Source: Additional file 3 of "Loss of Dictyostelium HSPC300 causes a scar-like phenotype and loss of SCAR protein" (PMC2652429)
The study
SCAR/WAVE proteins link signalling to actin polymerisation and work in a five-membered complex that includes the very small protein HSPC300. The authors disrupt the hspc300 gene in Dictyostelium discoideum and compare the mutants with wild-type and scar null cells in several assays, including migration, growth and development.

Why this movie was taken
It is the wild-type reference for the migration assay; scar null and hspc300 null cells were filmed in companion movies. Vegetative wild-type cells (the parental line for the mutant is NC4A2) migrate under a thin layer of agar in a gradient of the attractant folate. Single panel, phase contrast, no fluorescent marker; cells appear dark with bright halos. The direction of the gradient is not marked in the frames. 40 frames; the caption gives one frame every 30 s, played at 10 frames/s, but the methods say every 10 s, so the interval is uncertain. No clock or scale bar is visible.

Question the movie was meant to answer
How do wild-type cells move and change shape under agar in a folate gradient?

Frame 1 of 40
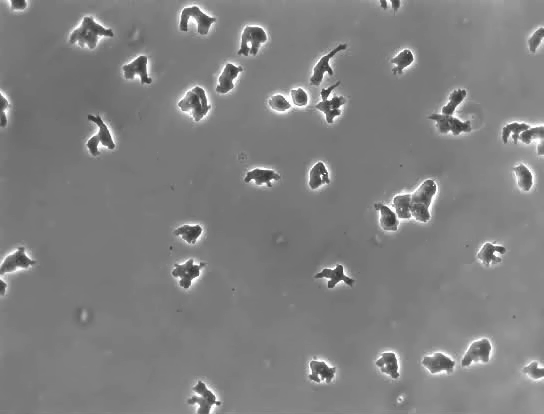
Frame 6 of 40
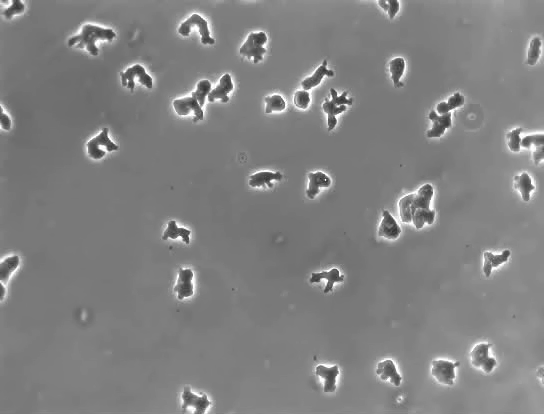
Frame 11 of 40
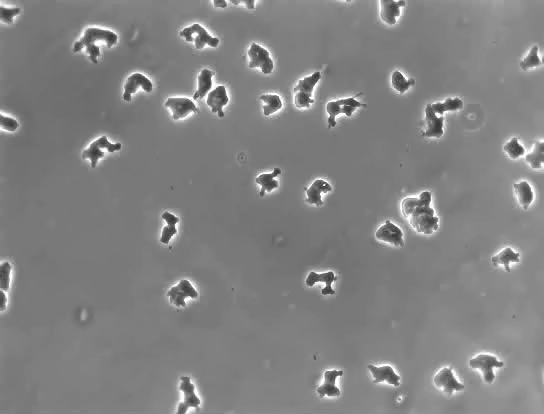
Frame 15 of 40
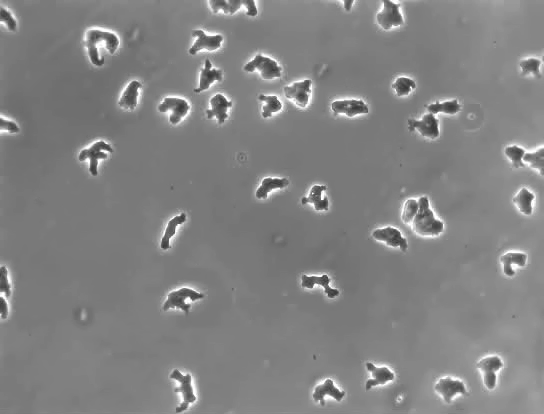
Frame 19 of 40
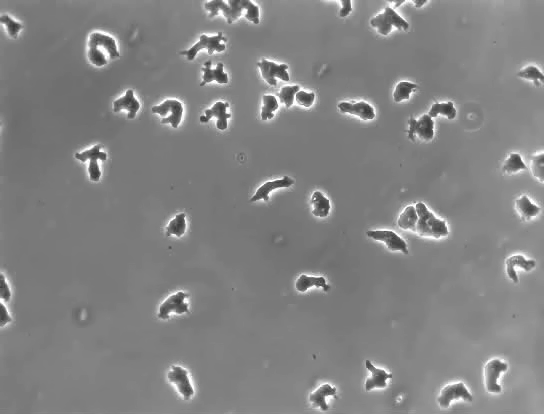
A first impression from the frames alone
Arched cells keep their concave side toward the common drift and their smooth convex side at the rear. Many wild-type cells are arches whose two limbs and hollow face the direction of travel, while a broad convex edge trails. The opposite arrangement, a convex fan leading a narrow tail, is the usual expectation for a polarised crawling cell. An earlier tally in the notes gave roughly 40% of deeply concave outlines facing the drift and 6% facing away. The arch may be a front split into two rival pseudopods with the middle of the edge stalled, so orientation would record where protrusion is inhibited as well as where it is active. Some early concave-side projections were retracting remnants, so the cause is not settled.

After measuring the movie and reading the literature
Arched amoebae crawl with their hollow side leading
In one movie of amoebae moving under agar towards folate, deep hollows in the cell outline face forward far more often than backward, and they form where the middle of the front lags behind its two sides; why it lags was not tested.

Vegetative Dictyostelium cells crawling under agar towards folate are often arches, and a deep hollow usually leads rather than trails. In the wild-type movie 34 of 38 tracks with deep hollows face the drift (p=2e-6, no left-right bias), and 58% of 423 cell-frames face down against 3% up. Four single frames with one score per cell agree. So do two cruder outlines, more weakly. 'Keep' overstates it: about 40% of deep hollows face sideways, only 31% of cell-frames are forward arches, and a few tracks face backward for up to a fifth of their frames. Measured against each cell's own motion, slightly more hollows face sideways than forward (51% v 45%).

Dependence on folate could not be tested, because no folate-free movie exists. Fig. 2A places the gradient along the drift.

How does a hollow form? Before an arch frame its floor creeps at 0.36 px/frame while limbs advance at about 1.35 and the rear at 1.2 (23 tracks). A tenth of the hollow had recently held a cell. So the middle lags; on average it is not pulled back. From the deepest frame, 19 of 19 arches vacate one limb's area within eight frames while the other limb's stays largely occupied, as the ring cell does by eye. Three cautions apply. Concave frames were selected, which forces part of this contrast, and no shuffled control was run. Over four frames, 80% of arch frames show no limb retracting and the floor catches up. Side-facing arches behave alike, so the lag is not special to the forward direction. Splitting of the front is supported; active inhibition of its middle is untested without actin and myosin markers.

In hspc300 null cells 11 of 12 tracks with deep hollows face the drift; scar null cells lean the same way on few data (8 of 10 tracks, shallower cut). Single-frame counts in both mutants are not significant. Deep forward arches are rarer there, 9% and 11% of cell-frames against 31%, but mutant cells are smaller and each strain has one movie.

The paper mentions large protrusions and pictures arches without naming or scoring them. Y-shaped splits with one arm later retracted are described in uncued cells (PMC2668753), and retention of the better-oriented pseudopod in cAMP gradients is reported (PMC2729408). What is left is an orientation count for a known behaviour: real, of modest interest.

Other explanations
1. Retraction of the middle makes the hollow: about 7%. Against: the floor still moves forward on average and hollow pixels were rarely occupied before. A minority of hollows could still arise this way.
2. Halo or segmentation artefact: about 3%. For: the halo is about 20 grey levels dimmer below and left. Against: no significant left-right bias in wild type, other thresholds agree in sign, arches plain by eye.
3. Passive lag of the middle (obstruction, agar or membrane mechanics, local folate depletion): about 20%. For: nothing measured excludes it. Against: isolated cells show it and part of the hollow ground is crossed later.
Separate question, cue: folate or own motion? Not separable. Left-movers (15 tracks) point left 0.50 and down 0.45; right-movers (13 tracks) down 0.26, right 0.06.
Separate question, SCAR dependence of orientation: not shown. The mutants keep the sign of the bias, but on few deep arches and one movie per strain.

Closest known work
NEAREST: PMC2668753 (opened). About 10% of splits give two equivalent extensions (Y-shape), one of which eventually retracts. Same: two limbs, one lost. Differs: no external cue and no orientation score for the hollow. Left as new: only the orientation count in folate and its comparison in two mutants.
PMC2729408 (opened): most pseudopods arise by splitting, biased towards cAMP; in the few cases with several, the better oriented is kept. Differs: starved cells, cAMP.
PMC3096608 (opened): new pseudopods mostly by bifurcation, then selection; a model compared with cells.
PMC12088397 (opened): competition between split pseudopods; the Fig. 1A legend describes splitting in Dictyostelium under agar. No population score of concavity.
PMC9466652 (opened): folate under-agarose solidity and circularity, no direction.
PMC3305346 (opened): protruding curvature peaks start near the front, not hollows.
PMC3212573 (opened): stationary side bumps retracted at the rear.
PMC4021067 (opened): folate chemotaxis; no shape match found.

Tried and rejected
Whole-image registration as a drift test: it locked onto cells. Two plain thresholds missed pale limbs; replaced by a halo-bounded watershed and later used as controls, where the bias is weaker. Idea that drift-facing arches fill in while side arches lose a limb: suggested by 4-frame kinetics (20% v 45%), failed at the deepest frame over 8 frames (p=0.78 and 0.55). Upward arches: 3 tracks, too few. Mutant limb kinetics: 5 scar and 6 to 7 hspc300 tracks; hspc300 limb v floor p=0.03, scar not tested. Physical scale and time not recovered.

